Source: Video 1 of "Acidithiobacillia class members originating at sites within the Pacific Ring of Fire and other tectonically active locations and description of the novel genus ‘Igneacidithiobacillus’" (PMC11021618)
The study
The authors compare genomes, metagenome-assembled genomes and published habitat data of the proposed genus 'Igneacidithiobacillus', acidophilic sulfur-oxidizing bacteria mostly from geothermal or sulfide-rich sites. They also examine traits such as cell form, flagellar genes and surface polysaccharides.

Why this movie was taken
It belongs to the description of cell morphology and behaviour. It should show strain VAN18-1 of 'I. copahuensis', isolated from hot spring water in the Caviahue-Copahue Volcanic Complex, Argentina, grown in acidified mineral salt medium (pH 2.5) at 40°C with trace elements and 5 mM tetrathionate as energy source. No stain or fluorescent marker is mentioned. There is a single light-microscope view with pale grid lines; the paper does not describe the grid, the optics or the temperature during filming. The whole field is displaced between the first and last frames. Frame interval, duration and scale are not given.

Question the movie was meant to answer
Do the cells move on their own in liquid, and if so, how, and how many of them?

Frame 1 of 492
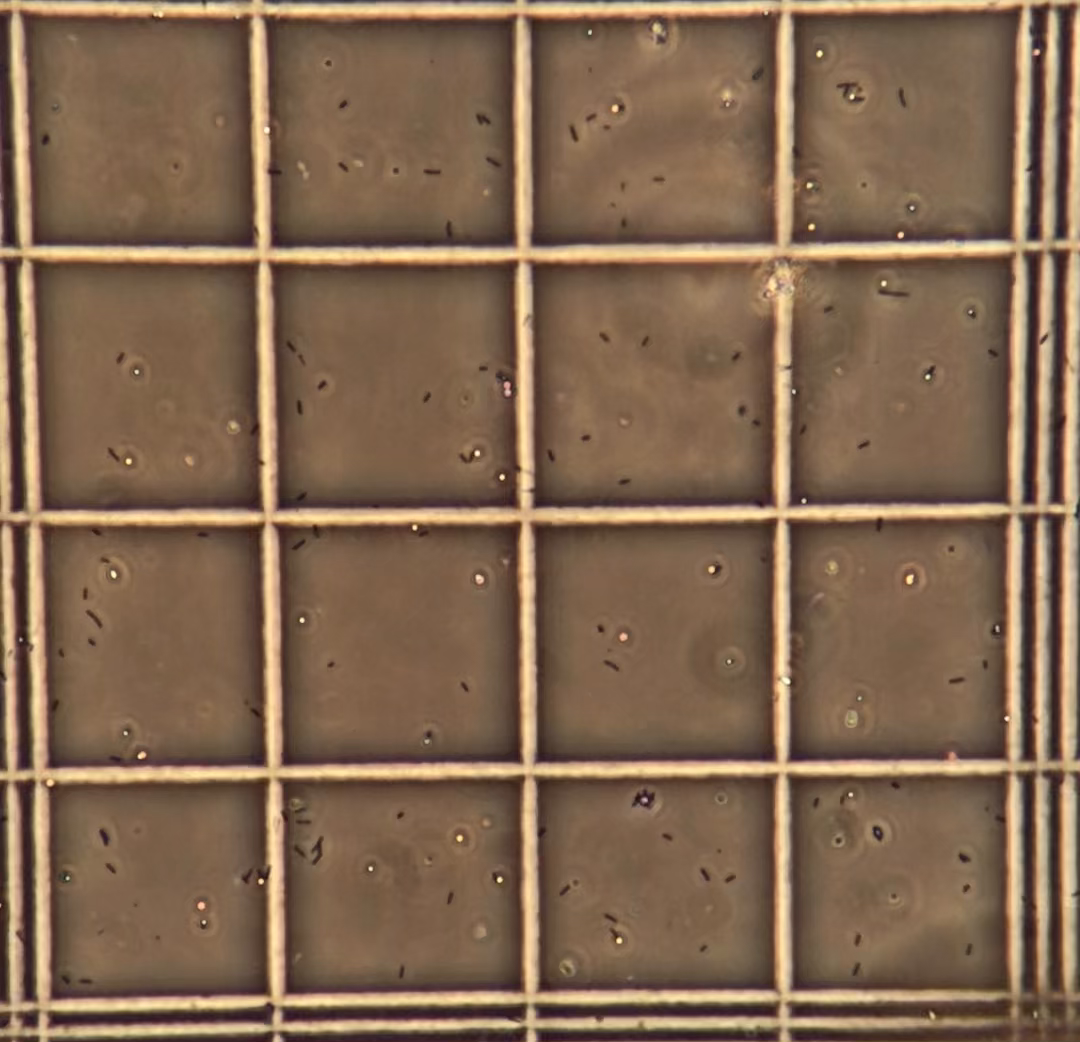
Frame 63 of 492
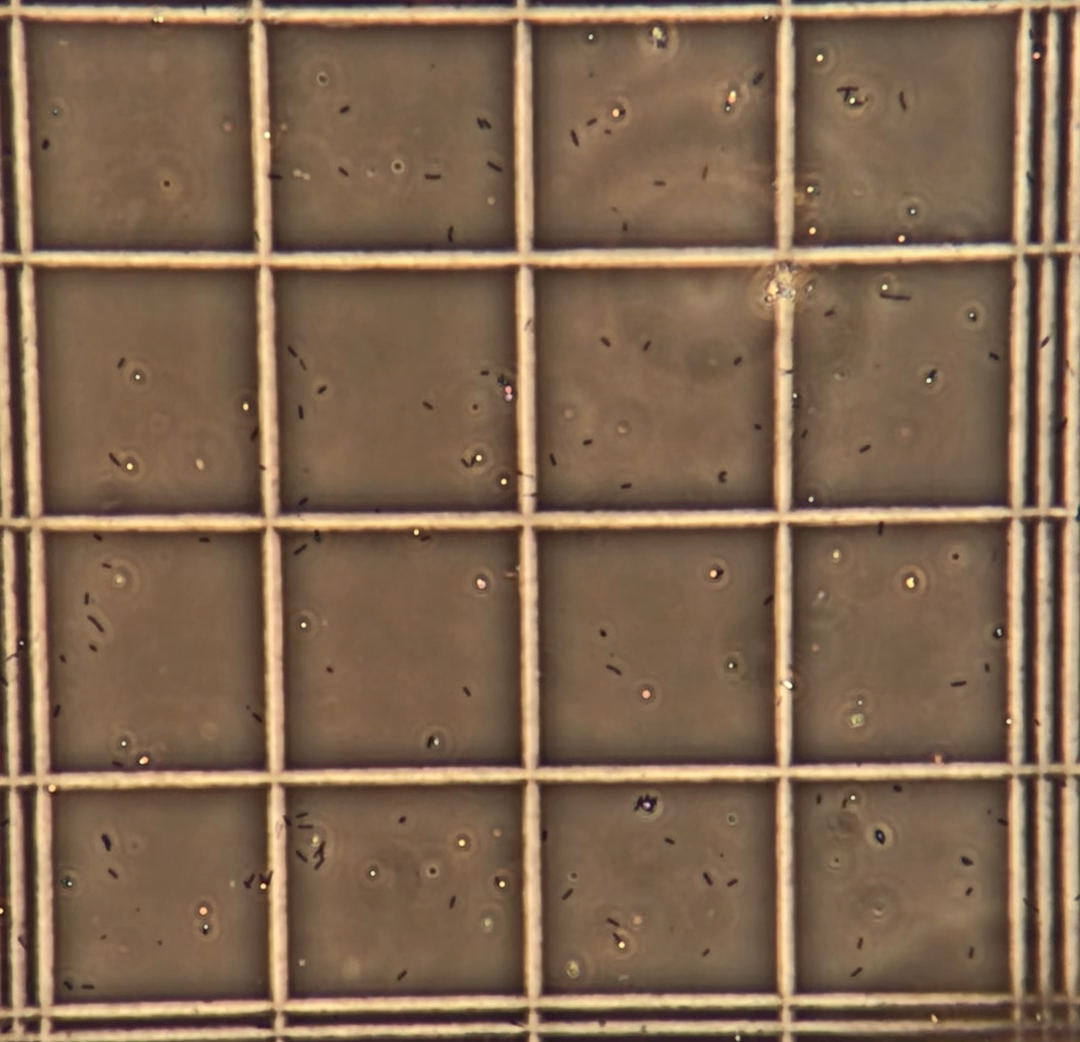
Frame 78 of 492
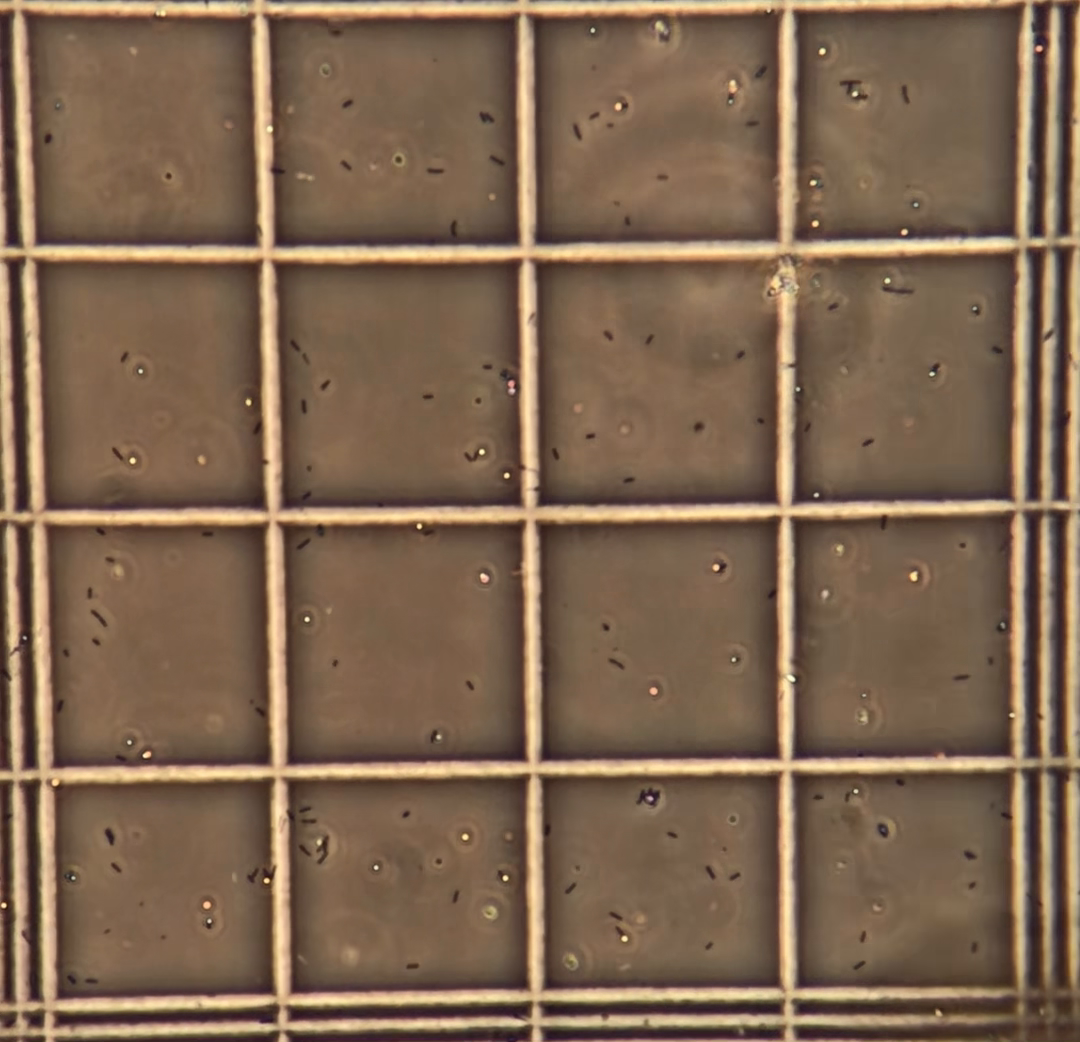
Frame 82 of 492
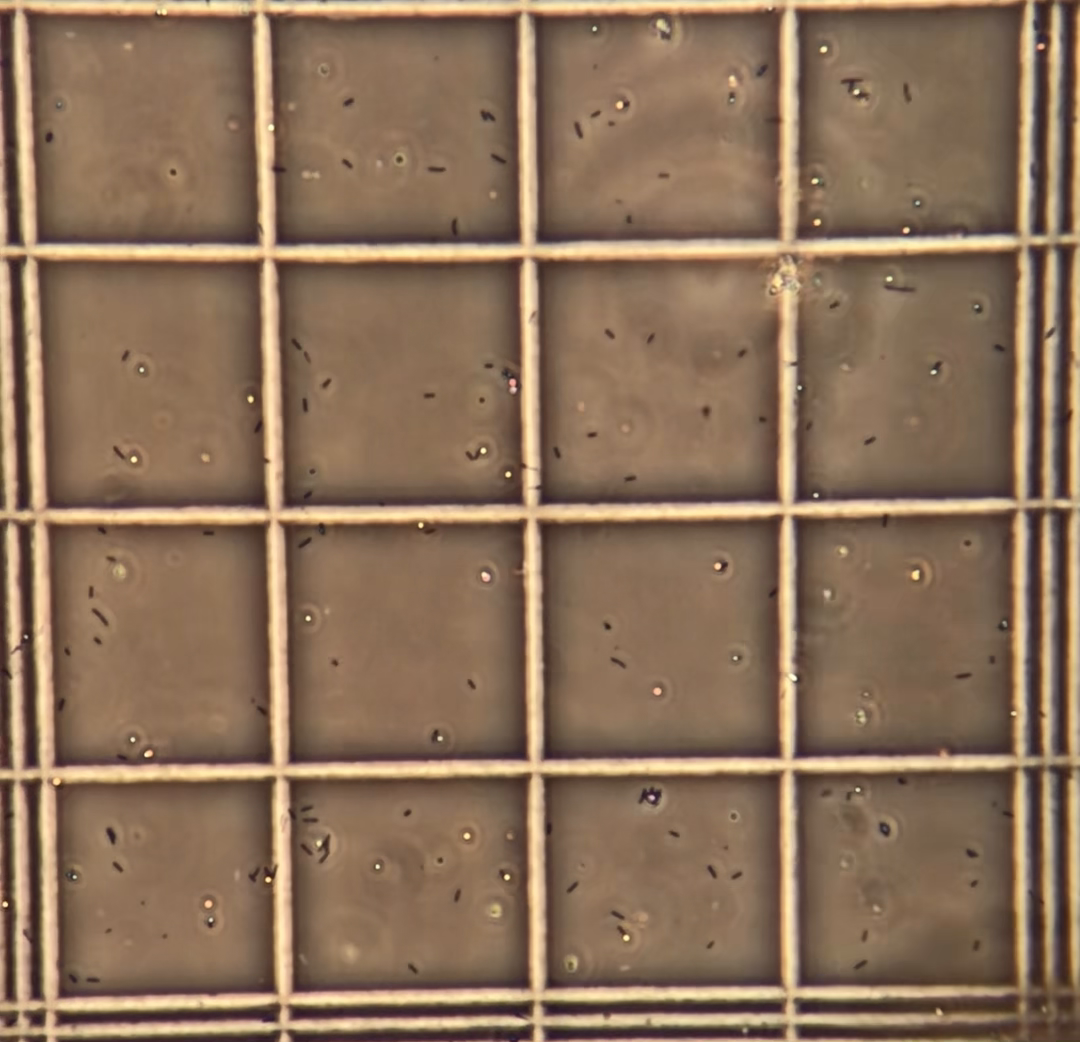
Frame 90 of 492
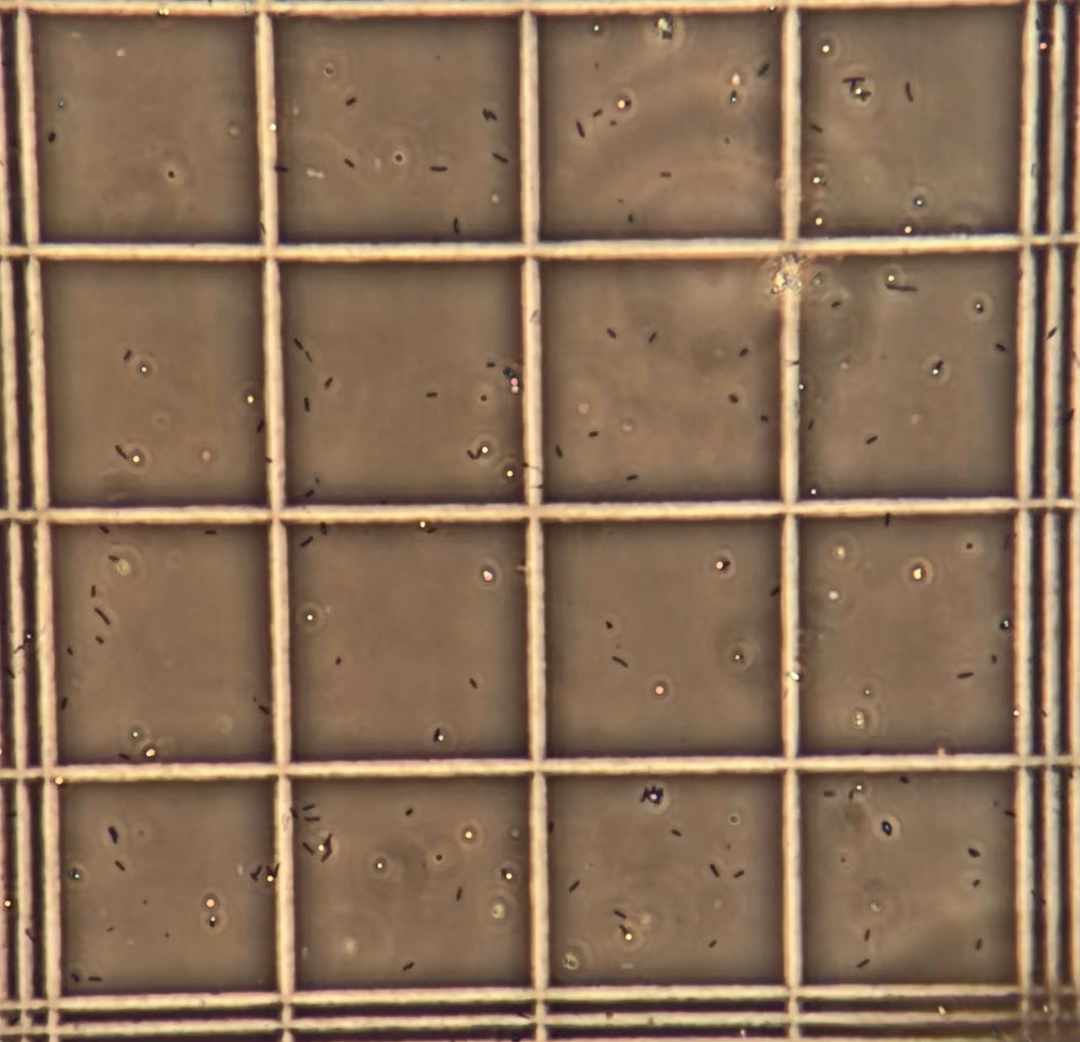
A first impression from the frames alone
The spinning rod turns in the same sense as the swimming loops, which a simple flagellar tether on the same glass does not predict. By the notes, the free loops are clockwise and the low rod's net spin is clockwise too. From known mechanics, a motor turning counterclockwise (seen from the filament end) makes a cell near the glass circle clockwise in a fluid-side view, but turns a body held by its filament counterclockwise in that view. A mirrored image flips both senses, so they should still be opposite. The match suggests the rod may be held by its body or one pole while a free flagellum pushes it round, that its motor runs opposite to the swimmers' motors, or that it sits on the other glass. The first option would make it a pinned swimmer, not the flagellum-tethered cell proposed in the notes. This is inference; no flagellum is visible.

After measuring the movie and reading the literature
Spinning bacteria may be held by body, not flagellum
In one movie of an acid-loving hot-spring bacterium, 3 of 3 steadily spinning cells turn in the same sense as the free cells circle; standard mechanics predicts opposite senses for cells tethered by their flagellum if all motors run alike, so these three may be stuck by one end of the body while an unseen free flagellum turns them, a pitfall already described for other bacteria.

The test that would decide the mechanism, labelled flagella or deliberately tethered cells, cannot be run on this movie. What follows is a confirmed observation and an untested cause.

VAN18-1 cells do two things at the grid glass: some swim in loops, others spin in place. The first reader saw one rod spinning in the same sense as the loops and argued that a cell held by its flagellum should turn the other way.

The observation holds. After drift correction the named rod makes 17.2 net clockwise turns at about 14 degrees per frame, too slow for aliasing. It pivots near one end and reverses twice; the same end stays fixed, but around the second reversal the pivot shifts by 1-2 pixels and fits poorly. Two faster rods make over 55 clockwise turns each, confirmed by centroid orbits that have no head-tail ambiguity. So 3 of 3 sustained rotors are clockwise. Two weak turners agree, and none of 109 rod-like stationary tracks makes more than one net counterclockwise turn. Synthetic rods of both senses are read correctly. Of 36 swimmer fragments, 24 curve over 60 degrees clockwise and none counterclockwise; two straight ones drift slightly counterclockwise. The curving fragments come from at least seven cells, the full loops from at least four.

The rotors are about as sharp as loops and stuck cells, while other swimmers blur, so opposite glass walls are unlikely if the chamber is deeper than the focus. Mirrored viewing would flip both senses together.

Two explanations remain. Cells pinned by a body pole and turned by a free flagellum (about 62%) explain the match without special assumptions. Flagellar tethers with motors running opposite to the swimmers' motors (about 28%) need three rotors to share that bias, yet the named rotor does reverse and three is few. A near-pole pivot fits both, and the short outline of the fast rotors may mean tilt or simply short cells.

The source paper says only that the strain is highly motile; its micrograph shows no evident flagellum, and the movie legend mentions only swimming. The idea is known: an H. pylori paper gives the loop rule and warns that apparently tethered cells may pivot on the non-flagellated pole, listing a study of rotation without tethering that I could not find. Two searches found no such report for Acidithiobacillia.

What is left is a modest new case of a known pitfall, in one strain, one field and three rotors. True antibody tethers filmed beside swimmers should spin opposite to the loops.

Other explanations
1) Tethered by the flagellum, with motors running mostly opposite to those of the swimmers. For: the named rotor shows both senses, so its motor seems to have two states; surface contact may change bias. Against: 3 of 3 sustained rotors would need the same opposite bias while 0 of 24 curving swimmer fragments go the other way. Only 3 rotors were counted, and near-wall loops may under-sample the other mode. About 28%.

2) Rotors on the opposite glass wall. Against: all three are about as sharp as loops and stuck cells, while other swimmers blur. This assumes the chamber is deeper than the depth of focus; depth is not stated. About 3%.

3) Frame aliasing. Against: the named rotor moves smoothly at 14 deg/frame; the fast ones would need about 300 deg/frame and would smear into discs. About 2%.

4) The mechanical rule does not apply (wrapped flagella, slip surface, unusual geometry). Not testable here. About 4%.

5) Flow, stage motion or Brownian turning. Against: many turns one way beside rods that stay still. Under 1%.

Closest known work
NEAREST, opened: PMC7834020 (passages), H. pylori. Same: counterclockwise motors give clockwise near-surface circles seen from the fluid; it warns that a cell may appear tethered but pivot about its non-flagellated pole while an invisible free filament rotates it. It lists Dominick and Wu 2018, 'Rotating bacteria on solid surfaces without tethering'; a title search did not find that paper and I have not read it. Different: another organism; the passages I read do not compare rotor and loop sense in one field.

Opened: PMC6855561 (passages), P. aeruginosa on anti-flagellin glass, where the tether is chemically assured, unlike here.
Opened: PMC6543871 (passages), A. caldus: one polar flagellum by TEM, swarming assays; no rotor or loop sense in the passages read.
Opened: PMC9021275 (passages), lophotrichous model: forward and backward swimmers circle at walls, wrapped cells go straight; no pinned cells in the passages read.

Left as new: only the sense match in VAN18-1, in one movie (3 rotors, at least 7 curving swimmers). Nothing comparable for Acidithiobacillia turned up in two searches.

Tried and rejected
- First rotor segmentation caught the dark grid edge and gave 0 turns; redone with row-background removal. Same fault for (835,823) and partly (874,990); redone in checks.
- Sought counterclockwise rods: 0 above 1 net turn of 109. Nearly round blurred objects do show slow net counterclockwise centroid drift (largest +5.0 turns, aspect 1.11), and one still rod has +3.2 at 0.27 px radius; I treat these as Brownian motion or noise.
- Sought counterclockwise loops: 0 above 60 deg of 36 fragments.
- Sought a passing swimmer behind the reversals: the only track within 60 px is the rotor itself, but the tracker misses cells over grid lines.
- Pivot position does not separate body-pinning from a polar flagellar tether.
- Absolute motor sense is not claimed: the optics are unknown. No speeds in real units: frame interval and scale are not given.

